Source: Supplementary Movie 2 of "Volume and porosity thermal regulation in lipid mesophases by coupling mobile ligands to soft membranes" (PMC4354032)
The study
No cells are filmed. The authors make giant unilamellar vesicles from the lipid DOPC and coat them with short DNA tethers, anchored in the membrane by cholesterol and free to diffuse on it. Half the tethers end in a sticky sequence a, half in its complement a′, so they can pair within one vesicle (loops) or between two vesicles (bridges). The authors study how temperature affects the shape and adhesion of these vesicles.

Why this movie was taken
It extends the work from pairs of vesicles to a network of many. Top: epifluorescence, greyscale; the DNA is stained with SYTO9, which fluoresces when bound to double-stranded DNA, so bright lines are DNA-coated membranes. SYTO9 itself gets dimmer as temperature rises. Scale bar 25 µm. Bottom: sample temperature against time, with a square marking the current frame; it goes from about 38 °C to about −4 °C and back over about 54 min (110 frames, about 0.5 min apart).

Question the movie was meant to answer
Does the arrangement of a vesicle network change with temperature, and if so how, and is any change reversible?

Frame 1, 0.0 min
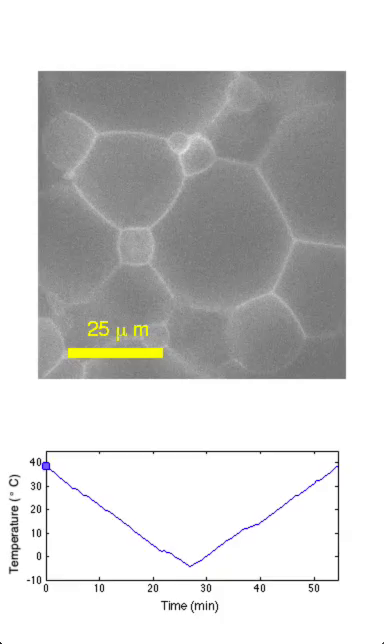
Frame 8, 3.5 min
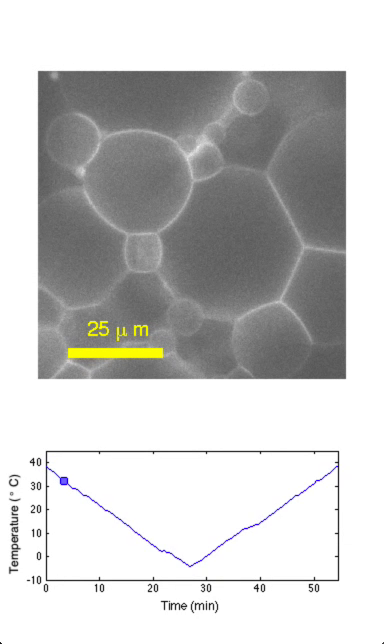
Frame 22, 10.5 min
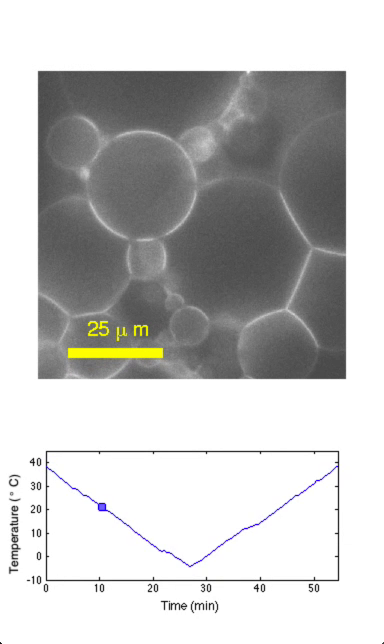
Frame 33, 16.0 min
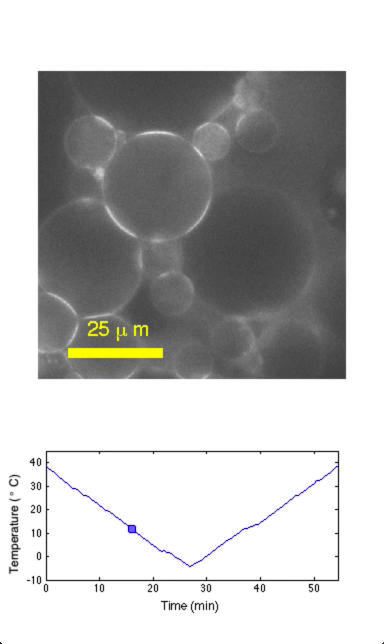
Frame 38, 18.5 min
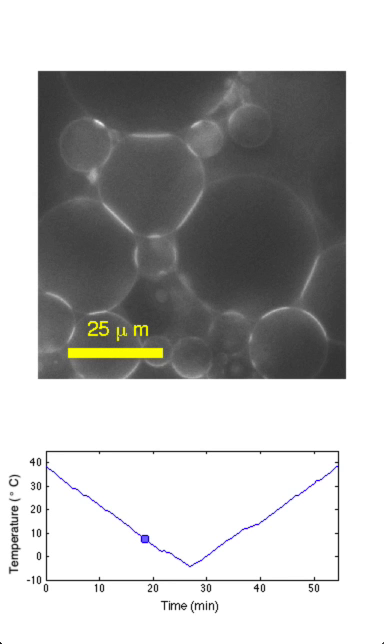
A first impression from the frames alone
The packing seems to expand and open pores on cooling, and to contract and close on warming. Seen: the long-walled foam of 0 min becomes near-spheres joined by short patches by 21.5 min, with apparent gaps between vesicles, and is a foam again by 38 to 54 min. The junction right of the central vesicle moves outward on cooling. By rough reading of the frames, the centre spacing of the upper and central vesicles grows from about 28 to 33 µm by 21.5 min. Inference: although every membrane shrinks, the network as a whole may have negative thermal expansion and a temperature-controlled porosity, because rounder vesicles hold their centres further apart. That is a material property, beyond the shape change of single vesicles, and could act as a thermal valve or filter.

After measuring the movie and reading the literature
Vesicle packing expands on cooling, as already published
When a clump of DNA-glued lipid bubbles is cooled, three neighbouring bubbles that could be traced move about 8% further apart and a gap opens between them, and warming reverses this, which is the result the source paper itself announces.

No single-plane movie can show that a whole packing changes volume, or that anything flows through its pores; both remain untested. What can be seen is that this foam of DNA-linked vesicles loosens on cooling. In 4 of 4 neighbour pairs that I could trace, the centres move apart. Upper and central vesicles go from 29.1 µm at 39 °C to 31.5 µm at 2 °C and back to 29.0 µm, and both spread from the small vesicle between them by 8-9% and return. A fourth pair spreads only 3.5%, had not contracted by about 13 °C on warming, and then leaves the frame. The interstice inside the three-vesicle triangle opens from 0.9% to 5-6% of its area and closes to 0.7%. The first reader's 28 to 33 µm was too large for 21.5 min.

Focus is the main worry. Soft frames dip out of line (f34, f49), but in sharp frames the central vesicle keeps its section diameter while becoming rounder. The single adhering pair repeats the effect more strongly, 8.2 to 13.3 to 7.8 µm with radii falling as distance rises. The single unbound pair shows no expansion on cooling; it drifts apart briefly on warming while defocusing, the wrong direction to explain the effect.

The likely cause is contraction of the bilayer around a nearly constant volume: vesicles lose the spare membrane that made large patches, round up, and separate. For this network that is inference; the paper tests it on pairs, seven in all.

One vesicle speaks against a simple reversible picture. The upper one grows in section to 29.25 µm on cooling, drops to 27.24 µm within one frame, partly closing the gap, and ends at 25.9 µm against 27.0 µm at the start. Sudden release through a transient pore would fit, and Methods and Supplementary Fig. 8 report such relaxations in first cycles, although focus also changed then. It helps explain why Fig. 5b and 5d differ at nearly the same temperature.

The finding is already in the source paper. Its abstract announces negative thermal expansion and tuneable porosity of the networks; its Results say of this movie that 'upon cooling, the network expands and pores open'; its Discussion proposes the temperature-dependent filter; Fig. 5 shows this network under 'reversible changes in porosity'. Searches returned nothing closer. Only the in-plane numbers are added, so I score it low.

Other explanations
1. Section depth alone (the first reader's own refuting case). For: focus shifts, and soft frames f34 and f49 shrink the central outline. Against: in sharp frames f38-46 the central diameter stays 37.7-37.9 µm while distances and void rise; the pair movie, with distance and radii fitted to whole outlines, repeats it. Not excluded without a stack. Probability 0.05 as sole cause.
2. Drift or scale change. Against: distances cancel drift, and the central diameter is constant. Under 0.02.
3. Weakening of bonds: melting would weaken adhesion on warming, the opposite direction. The paper does find bridges fall on cooling (Fig. 3e), but as a consequence of the shrinking patch. Under 0.03 as the prime cause.
4. Irreversible relaxation of the upper vesicle (1 event) alters part of the curve: probability 0.8 as a contributor, but distance rises before it and falls smoothly on heating.

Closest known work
PMC4354032 (opened; the source): same movie and same claim of network expansion, pore opening, reversibility and use as a filter. It quantifies pairs; what is left as new is only the in-plane numbers for this network (about 8% spacing, void 0.9 to 5-6% in one interstice).
PMC5792463 (passages read): lectin-linked vesicles form polygonal tissues 'with almost no gaps'. Same foam-like state; nothing on temperature-driven gaps in the passages found by 'thermal', 'temperature' and 'porosity'.
PMC5228033 and PMC6036420 (search openings only, not opened): negative thermal expansion in solids and lattices by other mechanisms.

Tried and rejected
Thresholding of the pair movie with a full-height crop picked up the plot box and was replaced by circle fits. Tracing of the top-left vesicle ran off the edge: its distances are not used. Unlinked control fits locked on a wrong circle after frame 43 and were replaced by frame-to-frame tracking. Void fraction of the whole plane was not attempted because out-of-focus vesicles fill the larger gaps.

